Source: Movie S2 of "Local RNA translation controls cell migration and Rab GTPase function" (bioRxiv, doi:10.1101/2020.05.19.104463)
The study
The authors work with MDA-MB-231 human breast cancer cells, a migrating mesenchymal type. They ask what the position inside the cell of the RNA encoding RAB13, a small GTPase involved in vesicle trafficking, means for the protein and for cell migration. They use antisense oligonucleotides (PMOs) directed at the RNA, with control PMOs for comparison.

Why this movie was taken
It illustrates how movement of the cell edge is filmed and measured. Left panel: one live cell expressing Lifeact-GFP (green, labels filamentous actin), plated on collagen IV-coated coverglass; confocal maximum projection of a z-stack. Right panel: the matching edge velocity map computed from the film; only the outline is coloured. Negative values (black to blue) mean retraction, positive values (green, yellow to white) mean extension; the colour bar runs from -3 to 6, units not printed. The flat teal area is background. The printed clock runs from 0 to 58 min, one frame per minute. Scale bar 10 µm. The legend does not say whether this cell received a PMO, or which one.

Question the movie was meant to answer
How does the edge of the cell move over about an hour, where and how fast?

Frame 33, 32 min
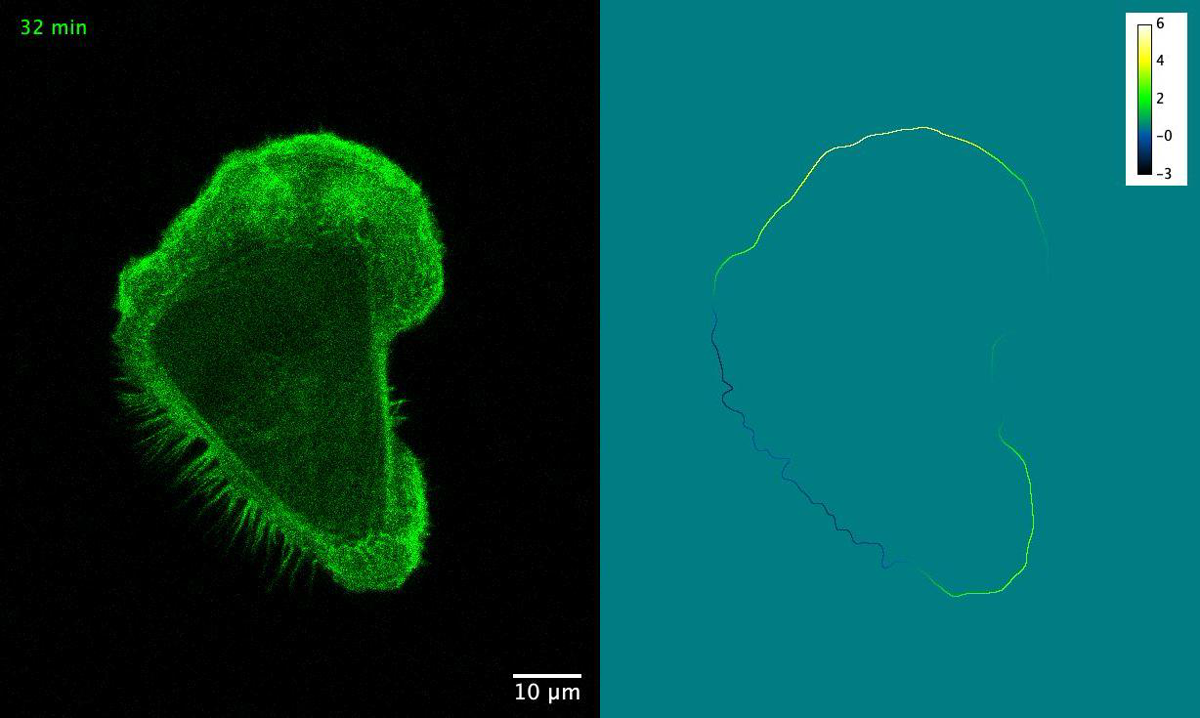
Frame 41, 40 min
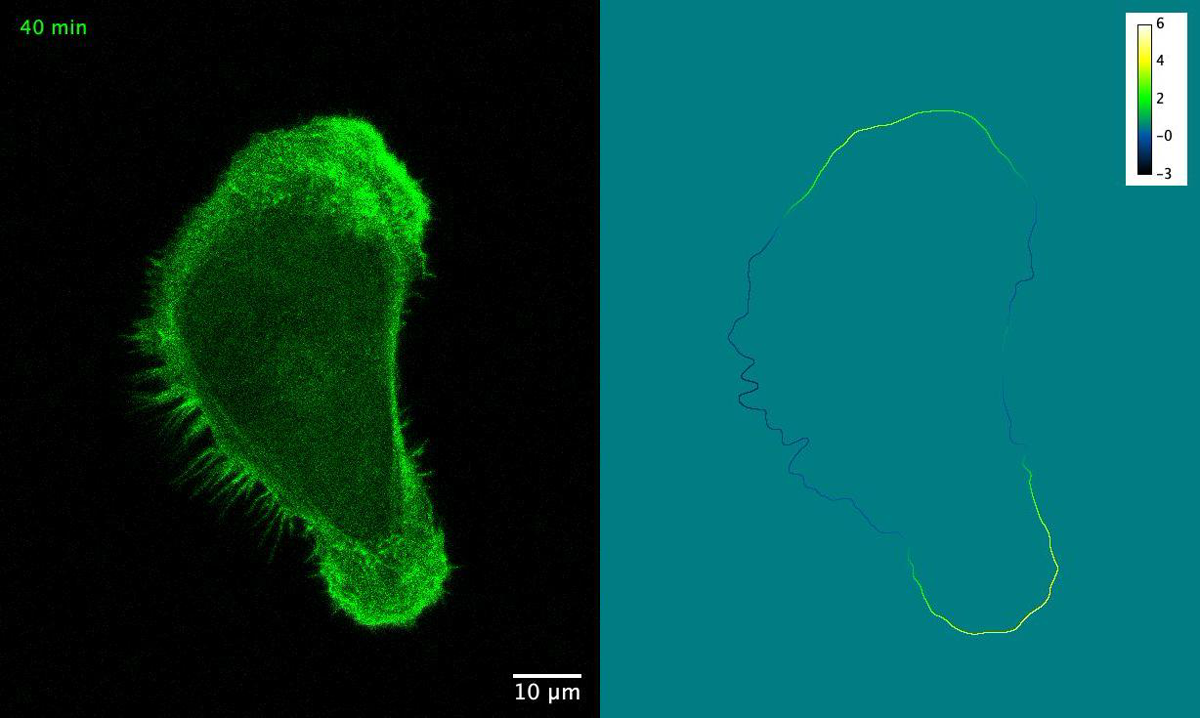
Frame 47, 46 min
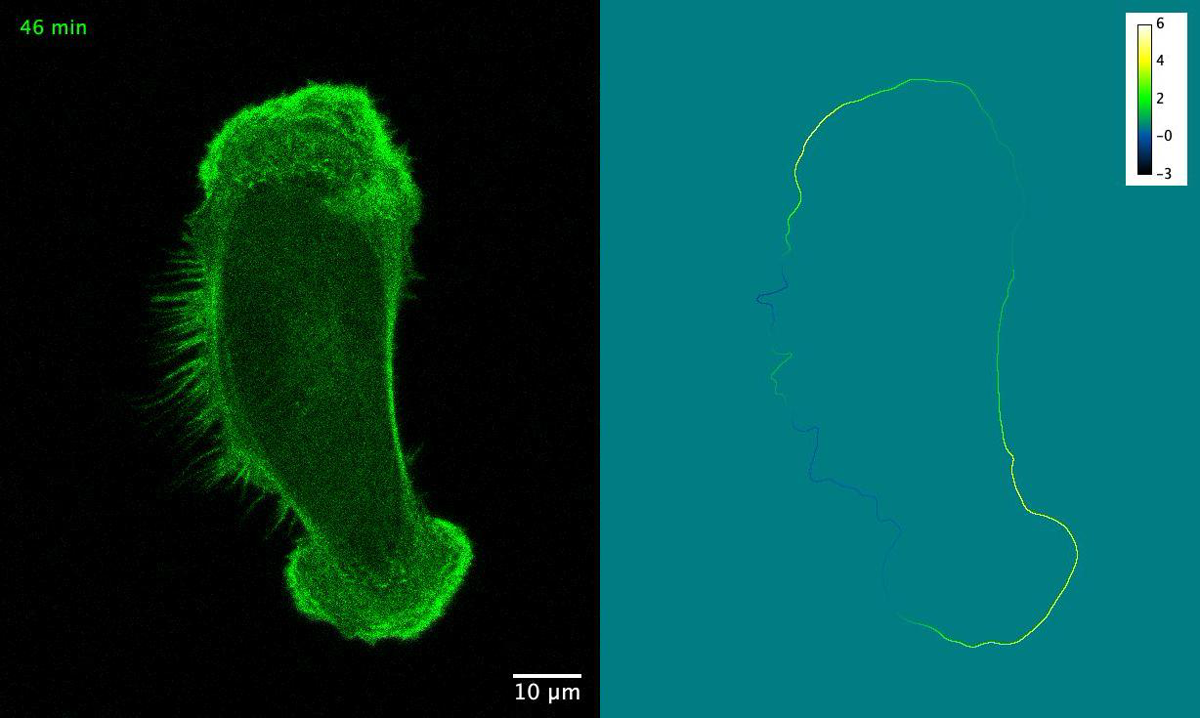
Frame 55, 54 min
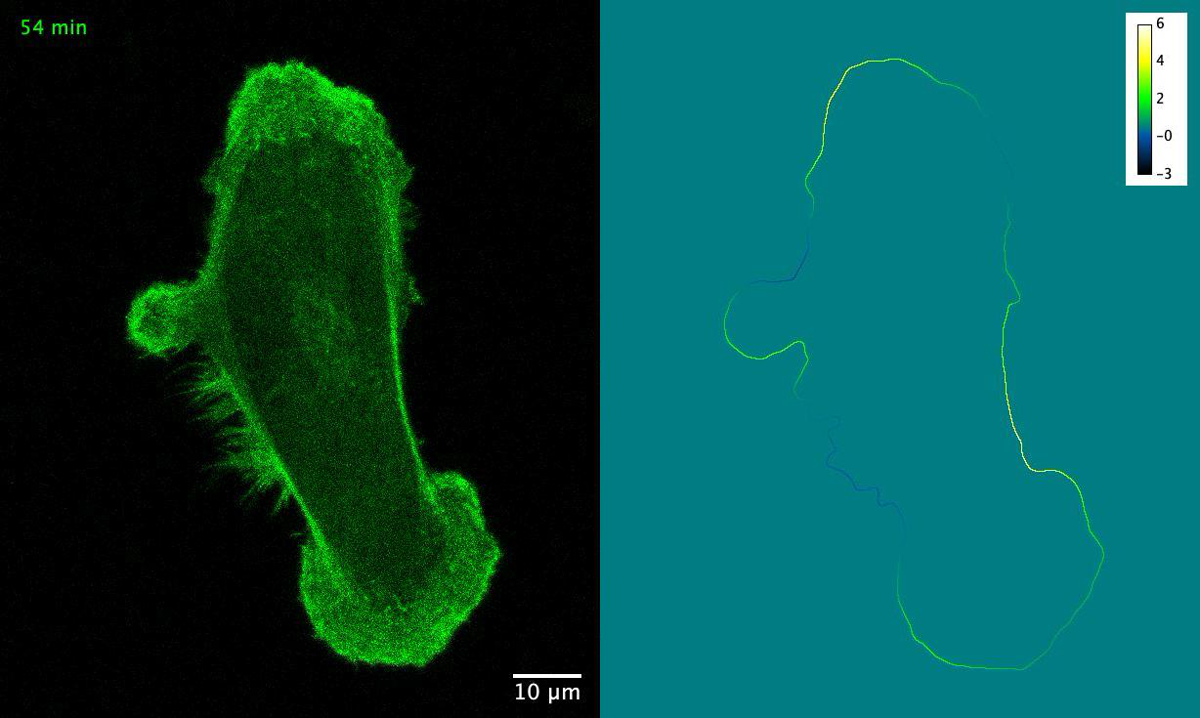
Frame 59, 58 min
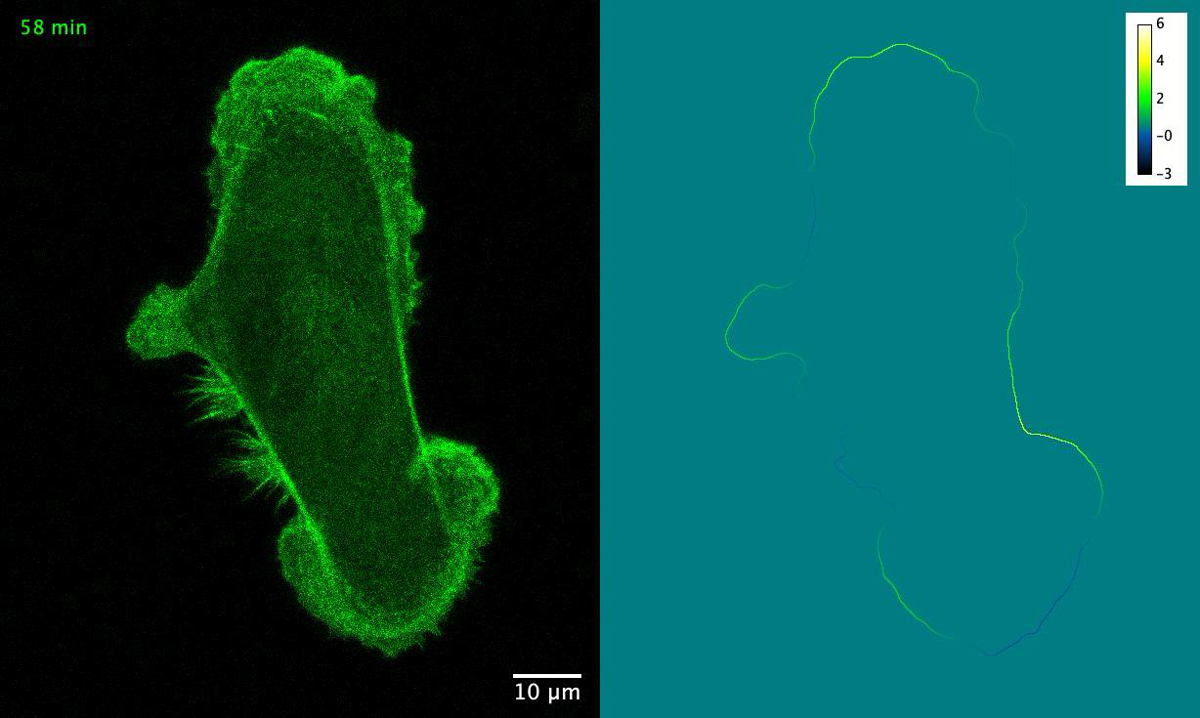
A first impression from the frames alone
The cell starts a knob at the far end of gathered retraction fibres, and cytoplasm fills the neck behind it. At 48-49 min neighbouring fibres gather into a dense fan. At 51 min the brightest compact F-actin is at the fan's outer tip, with separate fibres still visible between it and the body. By 53-54 min it is a rimmed knob, and by 58 min its neck has filled with body-like cytoplasm. Growth therefore appears to start away from the cell body. The shoulder tuft at 12-14 min has a similar history: fibres clump, a tuft forms and then a rounded lobe on a narrow stalk (16-18 min). Inference: surviving distal adhesions, or membrane zippering between fibres, may locally activate actin assembly and make a remote outpost that the body later joins. A bleb flowing through one wide fibre, or a ruffle folding over the fan, could look similar.

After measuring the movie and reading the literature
Actin sheet refills retraction fibres from their roots
In the one crawling cancer cell filmed, a round knob that seems to appear at the far ends of retraction fibres comes from a sheet of actin that spreads outward from the cell edge between the fibres, becomes brightest at its front, and is joined to the cell in every frame.

What could not be tested comes first: there is one filmed cell, one actin label and one frame per minute. Cause and guidance are therefore open, and a distal event shorter than a frame cannot be excluded.

A crawling cell that pulls back its edge leaves thin actin fibres stuck to the substrate. The first reader saw a knob at the outer end of such fibres late in this film and proposed that assembly started remotely, with the body joining later. The shapes are real; the proposed starting place is not supported.

The first reader's sheet lacked frame 51. In the full series spaces between fibres fill from their roots at frames 49-50, and at frame 51 a continuous pointed sheet reaches out. The bright outer spot comes at frame 52. On the knob axis the filled front lies 5.6 um from the body edge at frame 49, then 6.0, 7.6, 10.0, 11.3, and 13.2 um at frame 56. The actin maximum stays at the body edge until frame 50, then moves outward. The connection is at least 4.4 um wide in frames 51-56, and 0 of 59 frames show a separate island there, while an artificial gap is detected. This meets the first reader's own refutation test, within the frame rate.

Some measurements pull the other way. At frame 51 one fibre bundle is bright ahead of the sheet, and at frame 52 actin dips about 10% behind the spot. A band wider than the neck does not register the advance until frames 54-56, and a high threshold loses the dimming root. Hence 0.83 rather than near certainty.

The neck does become body-like: its actin falls from 105 to 60. Outer Lifeact rises over eight-fold, so fibres are not merely bundling. Of three fringe lobes traced in this cell, none starts tip-first; two are weaker cases, one with a hand-drawn axis. A clumped neighbouring group made no lobe.

The best account is a lamellipodium-like sheet restarting on a withdrawn flank and re-entering former ground. The paper reports mean edge speeds and shows this cell only at 6 and 7 min; Methods give 1.5 min against the legend's 1 min. Base-to-tip advance along filopodia at similar speed is published (PMC4167701), as is respreading along retraction fibres after mitosis (PMC7614879). Only the setting is left as new, in one cell.

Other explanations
1. Remote start at fibre tips joined later, 0.07. For: bundle bright ahead of the sheet at frame 51, distal maximum and 10% dip at frame 52. Against: sheet already filled to 7.6 um at frame 51, peak at the root until 50, connection at least 4.4 um wide in frames 51-56, 0 islands.
2. Bleb flowing through one wide fibre, 0.03. For: round shape, neck. Against: several fibres within a filled sheet, actin-rich from the first frame. No membrane dye.
3. Ruffle folding over the fan as sole cause, 0.04. For: thick patches in frames 53-57, maximum projection. Against: outer front advances and neck becomes body. A ruffle on top is compatible.
4. Passive zippering of fibres, 0.03. For: pointed apex at frame 51. Against: no fall in fibre count, clumped neighbour made no lobe, outer Lifeact rises over eight-fold.
5. Display or file artefact, <0.01.

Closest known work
Nearest opened: PMC4167701 (Hu 2014; passages read): the lamellipodium at a filopodium's base advances along its shaft to the distal integrin adhesion and overruns it, mostly below 40 nm/s. Same: base-to-tip advance along actin fibres, similar speed (at most about 40 nm/s here). Differs: new filopodia at a spreading fibroblast front; integrin imaged.
PMC7614879 (Ganguli 2023; passages read): states that daughter cells respread along retraction fibres and re-occupy the mother's footprint. Same: re-advance along retraction fibres into old ground. Differs: after mitosis.
Search results only, not opened: PMC10724141, PMC10165398.
Left as new: only the setting, retraction fibres on the flank of one migrating interphase MDA-MB-231 cell. Searches 30 and 33 returned no openly licensed paper on exactly that; older or closed work was not reachable.

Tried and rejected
First island test: uninformative above threshold 50, where body cytoplasm (about 60) breaks up; replaced by fill profile, whole-movie island count and neck width, with synthetic gap controls for the first two. Fixed box total (244k to 676k) includes body entering the box; replaced by an outer box. Fibre convergence by peak count: no trend. Lobe census by area gain mixes new lobes with ongoing advance and merging frames, so it gives no lobe rate and cannot test fringe against bare edge. Replication in Movie S1: nuclei only.

